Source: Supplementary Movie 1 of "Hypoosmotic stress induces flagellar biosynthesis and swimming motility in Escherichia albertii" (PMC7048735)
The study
E. albertii is a gut pathogen of humans and birds that has been described as non-motile and without flagella, although most strains carry a set of flagellar genes. The authors grow strains in media of different strength, salt content and temperature, and test whether culture conditions affect flagella and movement.

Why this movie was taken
It is part of the first look at individual cells in liquid. It shows live, unlabelled cells of strain HIPH16576 by differential interference contrast (DIC) microscopy, in a single field. There is no fluorescent marker. According to the text and methods, cells for this test were grown in tryptic soy broth diluted to one-tenth (1/10TSB) in a test tube for 18-24 h at 20 °C; the movie's own caption does not repeat the medium. No clock, scale bar or label is printed. The methods mention 20 s recordings for counting cells, but it is not stated that this is one of them, so timing and scale are unknown.

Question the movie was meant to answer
How do individual cells of this strain behave in liquid after this culture, and do any of them move actively?

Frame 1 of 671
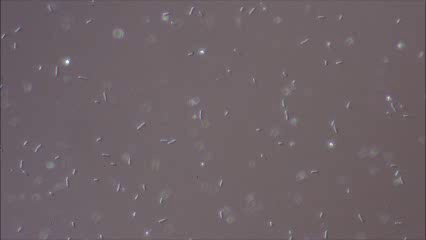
Escherichia albertii cells hang in dilute broth as short, separate rods, a population in which any individual swimmer could be picked out. In its motile relative E. coli, each cell builds several helical flagella, and rotary motors in the envelope turn them using the inward flow of protons. Counterclockwise rotation bundles the filaments and drives a run; a switch to clockwise loosens the bundle and the cell tumbles. The flagellar genes form a costly, tightly regulated hierarchy, often restrained by rich medium or warmth, so growth in weak broth at 20 °C may release them in a species long called non-motile. DIC cannot resolve single filaments, so movement must stand in for working flagella.

The cells lie at many angles with no shared alignment, and blurred discs among the sharp rods show that others sit above or below the focal plane. Compact bright spots are probably rods tipped on end or slightly out of focus. A few rods touch end to end, such as the angled pair near the centre, probably sisters that have not yet separated. One frame cannot show swimming. The test is whether some cells travel along persistent, independent paths, while Brownian motion only jiggles cells and flow carries neighbours together.

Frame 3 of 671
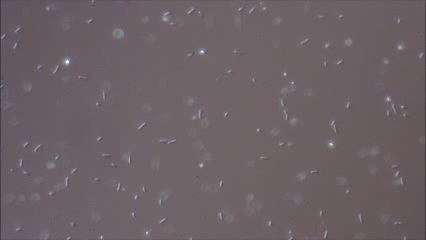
The cells are turning in place rather than travelling, and so short an interval cannot yet say whether heat or flagella turn them. The reorientations differ from cell to cell and nearly every rod stays within about a body length of where it was. Random collisions with water molecules would do this, but weak flagellar rotation could swivel a cell in the same way. No shared displacement points to flow.

Several turns are out of the plane. Near the right edge, one compact spot has opened into an upright rod while a neighbouring rod has shrunk to a spot, and a spot right of centre has become a lengthwise rod. This supports the earlier reading that many spots are rods seen end-on. Short cells should turn most readily, since rotational drag rises steeply with length. The end-to-end pairs hold together so far, consistent with unseparated sisters.

The brightest spots barely move, so they may be cells stuck to the glass by one pole. No cell is yet clearly swimming.

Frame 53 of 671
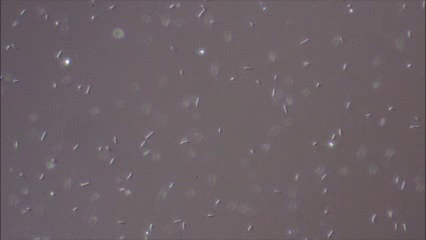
Some cells are now probably swimming slowly, because they keep one heading where Brownian motion should make them wander. In the left-hand part of the field, a rod moves steadily about three body lengths one way. A shorter neighbour travels about six in nearly the opposite direction, and a third rod moves across their paths. The angled end-to-end pair near the centre comes apart by about frame 13, one cell going left and the other right, so nothing was holding those two together. The brightest spots have not moved, which rules out stage drift and fits cells or particles stuck to the glass. Averaged over all free cells there is a downward drift of a little under one body length, too small and too uniform to give these opposite paths.

Flagella turned by the envelope motors are the likely engine, and they probably also turn the bodies. The rods swing and tip repeatedly as they advance, and the swings build up: the body angle changes by about 13 degrees over two frames, 25 over four and 33 over six, whereas thermal turning should grow only as the square root of time. In related bacteria a bundle pushing off-axis makes the counter-rotating body wobble (PMC6126814). Without a time scale, speed cannot be given.

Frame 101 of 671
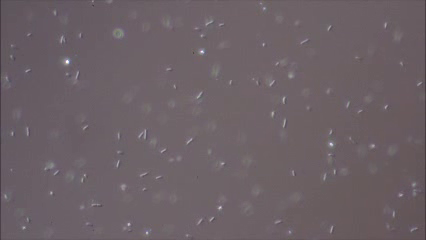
Swimming in this population looks uneven: some cells hold a course while others barely move. In the left part of the field, one short rod climbs steadily for roughly three to four body lengths, while a cell just beside it appears to travel the opposite way, tipping and blurring as it goes. At this scale viscosity keeps fluid motion smooth, so a passive current is unlikely to send close, similarly focused neighbours in opposite directions, which favours flagellar propulsion.

One cell that goes nowhere may show the motor most directly. Just below the fixed blurred disc at lower left, a rod keeps one spot while its body sweeps round through level, end-on and upright views, about two circuits of some 25 frames each. A cell caught on the glass by a flagellum or pole would be spun like this by its own motor, as in tethered-cell assays (PMC9100566). Other slow rods mostly reorient; they may have idle motors or few filaments, since in E. coli flagellar genes switch on in pulses in single cells (PMC13716390). Two rods farther right stay put, probably held to the glass.

Not every drift is a clean run. A long rod near the left edge slides sideways, nearly perpendicular to its axis. That could reflect an off-axis bundle, neighbours stirring the fluid or a local current, so it is weak evidence of swimming.

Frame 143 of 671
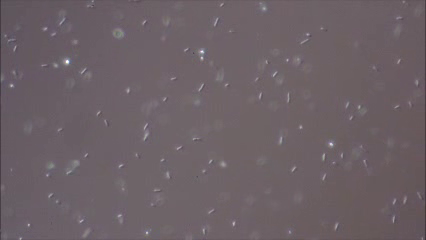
Several cells are holding steady, independent courses, which strengthens the case for flagellar swimming. Right of centre, two neighbouring rods separate: one goes down the field about two body lengths while the other moves up and sideways slightly farther. Both travel roughly along their long axes, as expected when a bundle pushes from one pole. Each advances in small, consistent steps, whereas Brownian steps would often reverse. Lower down, three more close neighbours take three different headings, hard to explain by shared flow.

Nearby rods that merely rock within about a body length give a useful comparison; their motors are probably idle or too few. The rod fixed below the blurred disc at lower left keeps revolving, always in one sense, which chance turning would not do, so it is probably a tethered cell with a working motor.

The descending rod briefly tips up into a bright spot, then flattens and continues the same way, so a bright spot need not be a stuck cell. Repeated rocking of the swimmers fits body wobble, though thermal turning could contribute. The two separating rods bend without a sharp turn. Lower down, a small cell heading right swings to head down the field within about a dozen frames, a possible tumble.

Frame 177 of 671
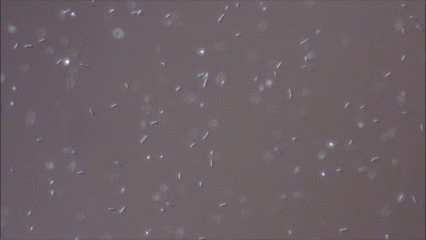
Independent propulsion still best explains the motion. In the upper right-centre cluster, one rod climbs while a shorter neighbour descends past it, each covering roughly one to two body lengths. Below the fixed bright spot near the top centre, an end-on cell opens into a rod and keeps descending through large changes in body angle, while a longer rod beneath it barely travels.

Further right, a long, bent cell, possibly a dividing pair, stays nearly in place but swings from upright to a shallow diagonal and back about every 18 frames. Such long cells should turn slowly and irregularly by thermal motion, so flagellar torque is almost certainly rocking it. The revolving cell at lower left, by contrast, comes to a halt near frame 175; its motor may have stopped or its body may have stuck.

Not all paths are smooth now. The rod that has been climbing in the lower left halts near frame 149, tips nearly end-on, and leaves to the left, roughly at a right angle to its former course and with no other focused cell touching it. That is the pattern of a tumble, the pause in which a bundle loosens and re-forms.

Below centre, a blurred cell comes into focus, moves sideways and lines up end to end with a cell moving up the field, so end-to-end contact can be a chance meeting.

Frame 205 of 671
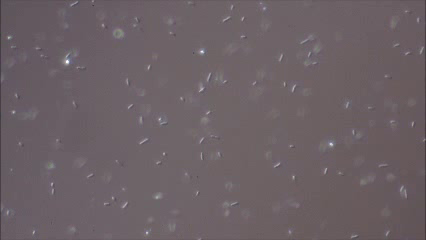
Cells keep making slow, directed progress, though not all of their motion is independent. Below centre, the two rods lined up end to end part: one goes left and slightly up the field, the other right, until they lie side by side. This confirms that their contact was a chance meeting. Farther up, a short cell drifts steadily left for two to three of its own lengths while others nearby move downward, as expected if separate flagellar bundles drive them.

Just above the parting pair, two angled rods both move right by about a body length and nearly keep their spacing. Several other cells share this rightward component, so a weak local current, or swimmers dragging fluid past each other, may add to propulsion here.

The upper rod of this pair swings from diagonal through level to the opposite tilt and back, then repeats the sequence while advancing, at about 20 frames per swing. Its angle traces a smooth wave, followed through every stage. Thermal turning would rarely retrace itself so regularly, so this is probably body wobble from motor torque.

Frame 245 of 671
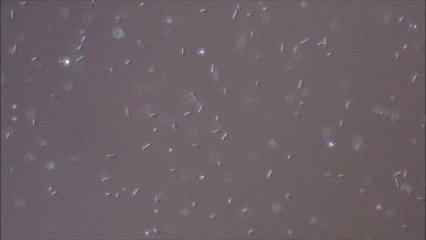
Neighbouring cells are still driving along separate courses, and opposing traffic in the right-hand part of the field makes a shared current a poor explanation. Beside the fixed bright spot there, a short rod moves up and left about two body lengths, tipping briefly end-on, while a blurred neighbour descends; they may lie at different depths. Farther up, another short rod descends about three lengths and then leaves focus. Near the lower right, two close cells travel up the field as a third moves down toward them, so a cluster forms by encounter rather than division.

An upright rod between these movers keeps its place while rocking slightly, probably held to the glass, which rules out stage drift. Below it, a cell turns steadily from upright to level with almost no net travel, so turning alone is not evidence of swimming. That slow swing could be thermal or weakly motor-driven. Flagellar thrust best explains the sustained paths.

Two cells change course sharply, each by roughly a right angle within about a dozen frames. Near the ring-like disc, one heading down the field turns left soon after frame 205, and near the lower right edge a rod heading up and right swings to head down and right near frame 231. Both are candidate tumbles, in which brief clockwise rotation would splay the bundle and reset the heading.

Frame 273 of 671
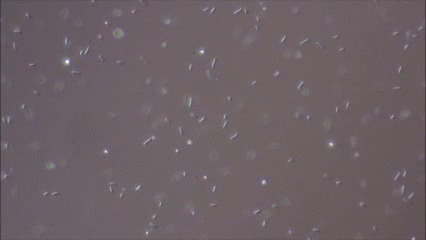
Cells with flagellar thrust are still the best explanation, and the clearest evidence is a crossing below centre. A rod that starts beneath its neighbour heads right and down the field as the neighbour heads left and down; they pass and end two or more body lengths from where they began, each advancing in small, same-direction steps. Just below them, a third cell first climbs, then turns by nearly a right angle near frame 253 and goes left, another candidate tumble. Brownian steps would reverse more often, and a uniform current could not separate the pair this way.

A local current probably adds to some motion, however. Slightly higher, three close rods all shift right by about a body length, and only one also climbs clearly. Their shared component supports the earlier caution about drift. The climbing rod swings repeatedly between steep and level, about every 13 frames, a regular beat more consistent with body wobble from motor torque than with thermal turning.

Farther left, a small cell descends until it meets the end of a long rod that rocks but hardly travels, another end-to-end contact made by encounter.

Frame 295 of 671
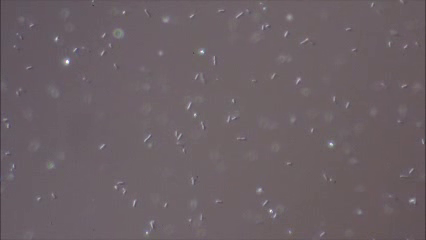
Cells are still holding opposing headings over very short distances, which again favours flagellar thrust over a shared current. Below centre, one short rod moves right and another moves left in consistent small steps until they meet. Just above, a cell travels left past a neighbour moving right, while a third comes down from the upper left. The clusters therefore form by encounter, with no sign here of attraction or lasting adhesion.

Under the meeting pair, another rod descends about one and a half body lengths while alternating between end-on and lengthwise views. Body wobble from motor torque probably contributes, though thermal turning could look similar in so short a cell.

One very bright spot to the right of that rod slides down and left by about a body length while three other bright spots stay fixed. It is a free cell seen end-on: the rod that was travelling down and left here until it tipped up. My earlier grouping of the brightest spots as stuck was therefore too broad.

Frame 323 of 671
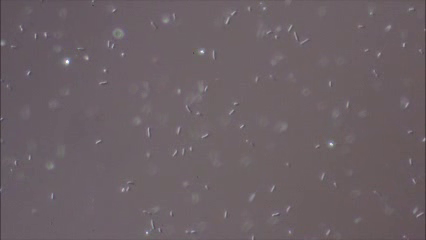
Cells in the upper left are still driving past one another on opposing courses, so flagellar thrust remains the best explanation. One rod moves right about two to three body lengths while a neighbour travels left about one and a half, ending just above it. A third goes left as a fourth moves right and down. Each keeps its heading in small steps that uniform flow or Brownian motion should not produce together.

Near the ring-like disc, a descending and a rising cell meet and lie side by side, another chance encounter. Lower down, a rod tips end-on and reopens at new angles while moving less than a body length. That is probably thermal turning, or a motor too weak to propel it.

The loose bright spot noted earlier opens back into a slightly blurred rod after about frame 305 and moves on down and left, as a free cell seen end-on should. If recording ran near 30 frames per second, these swimmers would cover only a few lengths per second, slower than typical E. coli, perhaps from few filaments or weak motors.

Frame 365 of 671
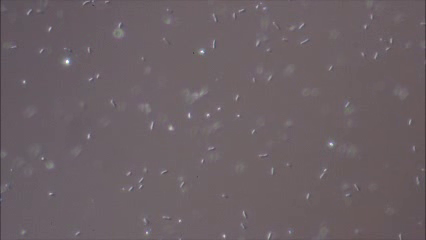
Three cells that began side by side near the centre fan out, which favours separate propulsion over uniform flow. The middle rod descends about four body lengths, one neighbour goes down and left nearly three, and the other down and right about two and a half. Each keeps its heading in steady steps, with no clear tumble. All three descend, as does a rod just above them, so a local current may add to their thrust; averaged over all free cells, though, the downward movement is only about half a body length here, far short of theirs.

A longer rod above and left of the trio gives better evidence of torque. It swings from upright to a shallow diagonal and back about every 22 frames while rising less than a length. Random turning rarely repeats so neatly, so a motor is almost certainly rocking it.

At the left, a small cell heading right and slightly up turns back down and left near frame 345, then sets off right again by about frame 361, two sharp changes of course with no focused neighbour near. Lower left, two close rods shift right together by about one and a half lengths, keeping their spacing and moving partly sideways; drift is plausible there.

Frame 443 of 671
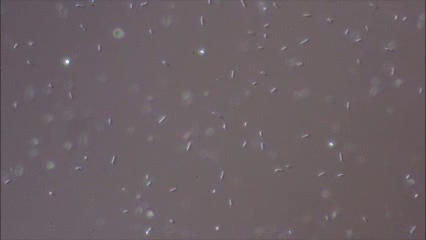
Thrust and a weaker fluid drift are probably both moving these cells. Below centre, two rods travel down and right together for about three to five body lengths, nearly keeping their spacing. Just to their left, another rod goes steadily down and left about seven lengths, until it reaches a fixed bright spot. The diverging paths favour flagellar propulsion. Their common descent, also seen in the earlier trio, suggests a downward current, but averaged over all free cells it amounts to only about one body length in this stretch, so most of each path must be the cell's own.

One end-on cell near the centre opens into a long rod and descends three to four lengths on a nearly straight path, while its body passes through diagonal, level, end-on and upright views. A straight track with such large changes of angle fits body wobble from motor torque, though drift plus turning could look similar. The long rod to its left still swings repeatedly, about every 22 frames, and rises less than a length.

Lower left, several cells crowd together, then spread as one leaves to the right and another crosses down and left, so they do not stay attached. A rod at the upper right keeps its place and angle, probably held to the glass.

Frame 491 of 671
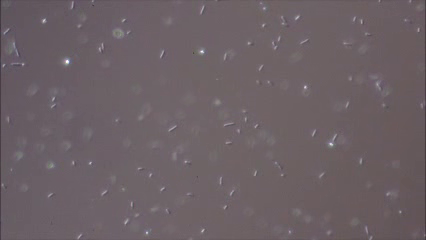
Neighbouring cells are again being driven in opposite directions, on top of a slow downward drift. Below centre, a short cell travels down and right about three of its own lengths, passing a longer rod that climbs about one and a half. To their upper right, another short rod descends roughly four lengths in even steps as two cells above it edge upward. Such spread in speed and heading suggests that flagellar output differs among cells, because the drift averaged over all free cells is only about half a body length here.

A longer rod near the centre descends nearly two lengths without changing pace, even as its body turns from upright to level and moves broadside for a time. A polar bundle would normally push along the axis, so drift probably helps, though the average drift would supply only part of this descent and body wobble could swing the rod across its path. The swinging rod above and left of it keeps changing angle while now drifting right and down, so its motion is ambiguous too.

At the left, the small cell that has been crossing the field to the right turns sharply down near frame 457, moves about a body length, and then turns on the spot. It could be a tumble followed by a pause.

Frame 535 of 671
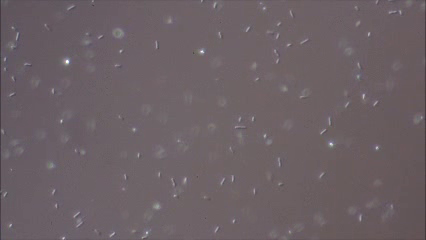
Flagellar thrust again best explains how close cells separate, now seen in two pairs in the upper left. Below the ring-like disc, one rod travels down and right about three body lengths in even steps, while its partner goes up and left about one and a half before blurring out of focus. Lower down, two short rods tip end-on together and then reopen; one descends steadily two to three lengths, while the other shifts sideways and curves upward. Uniform flow or sinking could not part either pair, and thermal steps would reverse more often. The shared tipping may be local shear or the cells turning each other through the fluid. The first rod swings through upright, diagonal and level views without slowing, as body wobble would, and the downward drift of the free cells has now almost gone.

At lower left, below the fixed blurred disc, the cell at the tether point is turning again, after standing end-on and nearly still. It sweeps round mostly in one sense every 20 to 30 frames, so its motor probably paused rather than failed.

Farther right, a rod touching a fixed bright spot climbs away by about two lengths, so that contact was not lasting adhesion. The upward-curving cell turns gradually, not with the abrupt reorientation of a clear tumble.

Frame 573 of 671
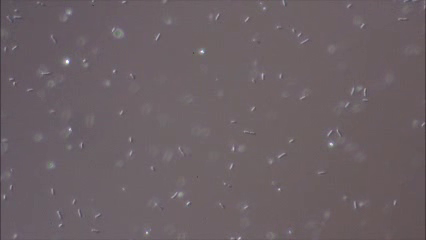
Flagellar thrust, with perhaps a little local current, moves the upper-left cells. Five or more rods there share a rightward component, as drift would produce, yet their vertical courses differ: one advances about three lengths nearly along its axis, one climbs until it meets the ring-like disc, and two descend. More telling, a short cell just below that disc travels down and left for over three lengths while its neighbour goes down and right, a separation uniform flow would not give.

Left of that pair, another short cell first heads down and left, then swings to down and right, bending by roughly 80 degrees within about ten frames before holding the new course. At lower left, a small cell moving right turns up the field by about 70 degrees near frame 565. Like the earlier sharp turns, these could be tumbles or brief motor switches, although a curved swim or a meeting with a cell out of focus could look the same.

The tethered cell at lower left is still revolving. Lower down, a cell alternates end-on and lengthwise views while creeping steadily about two lengths. That could be motor-driven wobble or thermal turning carried by drift.

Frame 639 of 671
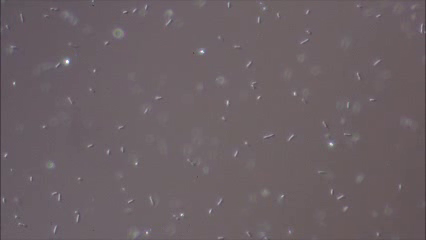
Flagellar thrust still best explains how these close cells part, even though several share a rightward drift. Near the fixed bright spot at right of centre, a rod climbs about two body lengths, roughly along its axis, while a shorter cell starting just above it descends past on the other side. Of the two angled rods above the spot, one moves right about two lengths and the other descends more than five. Just above them, a rod breaks from a small cluster and heads down and left, against that rightward motion, then bends to the left above the spot. A level rod below keeps its place and angle, so the stage is not drifting.

Both fast descenders blur as they go, so flow that differs with depth could add to their speed. The climber alternates between upright and diagonal about every 25 frames while advancing steadily, and a long rod to its left swings similarly as it moves right. This again suits motor-driven wobble. None of these tracks shows an abrupt turn, but at lower left a small cell that has been climbing steadily reverses to head right and down near frame 625, a candidate tumble. The tethered cell close to it is still revolving.

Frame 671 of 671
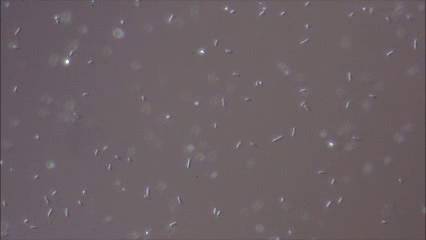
Flagellar propulsion is again the best explanation for cells that advance along their axes and against their neighbours. A rod just above the fixed bright spot at right of centre, the one that left the small cluster going down and left, now heads up and left for about three body lengths, pointing roughly along its path, until it meets another cell. It has changed course by about a right angle, though gradually. A cell above it drifts right, while an upright and a level rod nearby hold their places, so neither stage drift nor uniform flow fits. Below the spot, two short rods pass: one goes down and left as the other rises, each covering one to two lengths in even steps.

Left of centre, a long rod comes into focus and turns steadily from level to upright with little travel, through weak torque, shear or thermal turning. At the tether point in the lower left a second cell arrives and lies against the revolving one, another encounter.

The movie thus supports slow, uneven active swimming in this strain, with sharp turns now and then and only a weak current, although the flagella themselves are not resolved.

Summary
In motile relatives such as E. coli, proton-driven motors turn helical flagella, which bundle and push the cell. Here, most E. albertii cells in focus advance slowly while their bodies rock. In frames 1-3 the rods only turn and tip, an interval too short to reveal travel. From frame 53 many hold headings, and this lasts to frame 671: in 48 frames a free cell typically moves about two body lengths, fewer than one in five moves less than one, and a similar share moves more than three. Cells cross (273), meet and part (205, 323), or fan out (365), with little lasting adhesion. A weak downward drift is present from the start, about a body length in 80 frames, and is almost gone after frame 491. Two rods, at upper right and right of centre, keep their place throughout; they are probably stuck to the glass and rule out stage drift. A rod at lower left revolves about one point, stops near frame 175, and turns steadily again from about 483. Times are frame numbers because the recording rate is unknown.

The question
The movie answers largely yes: most cells in focus probably swim actively, though slowly and unevenly. Close neighbours part or cross (53, 143, 273, 535), and cells two to three body lengths apart go opposite ways as often as the same way, which a shared current cannot do. Travel along the body axis is commoner than broadside travel, and the revolving, apparently tethered cell shows torque without any drift. Some single tracks stay ambiguous (443, 491). The movie has no killed or non-flagellated control, scale or clock, so it cannot give speed or a strict motile fraction, show the flagella, or establish that the culture conditions caused the swimming.

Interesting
First, neighbouring cells differ greatly in travel. In E. coli, flagellar genes fire in pulses in single cells (PMC13716390), or motors may vary in number or power. The difference is fairly sure, its cause a guess. A flagellin-promoter reporter with filament staining, tracked cell by cell against a flagellin mutant, would test it.

Second, cells do turn sharply now and then. About a dozen clear cases change heading by 70 degrees or more within roughly 8-16 frames, for example at 149, 205, 253, 347 and 625. They look like tumbles, but whether motors switched is a guess. High-speed three-dimensional tracking, tethered-cell assays, and comparison with a cheY mutant, which in E. coli swims smoothly, would tell.

Third, many rods rock with a steady beat, typically every 13 to 32 frames (177, 205, 365), in about a quarter of the track stretches tested against one in twenty expected by chance. At the typical pace that is roughly 0.7 body length per beat. Body wobble from an off-axis bundle (PMC6126814) is the likely cause, with moderate to high confidence. Recording before and after a proton uncoupler such as CCCP would show whether it needs motor torque.

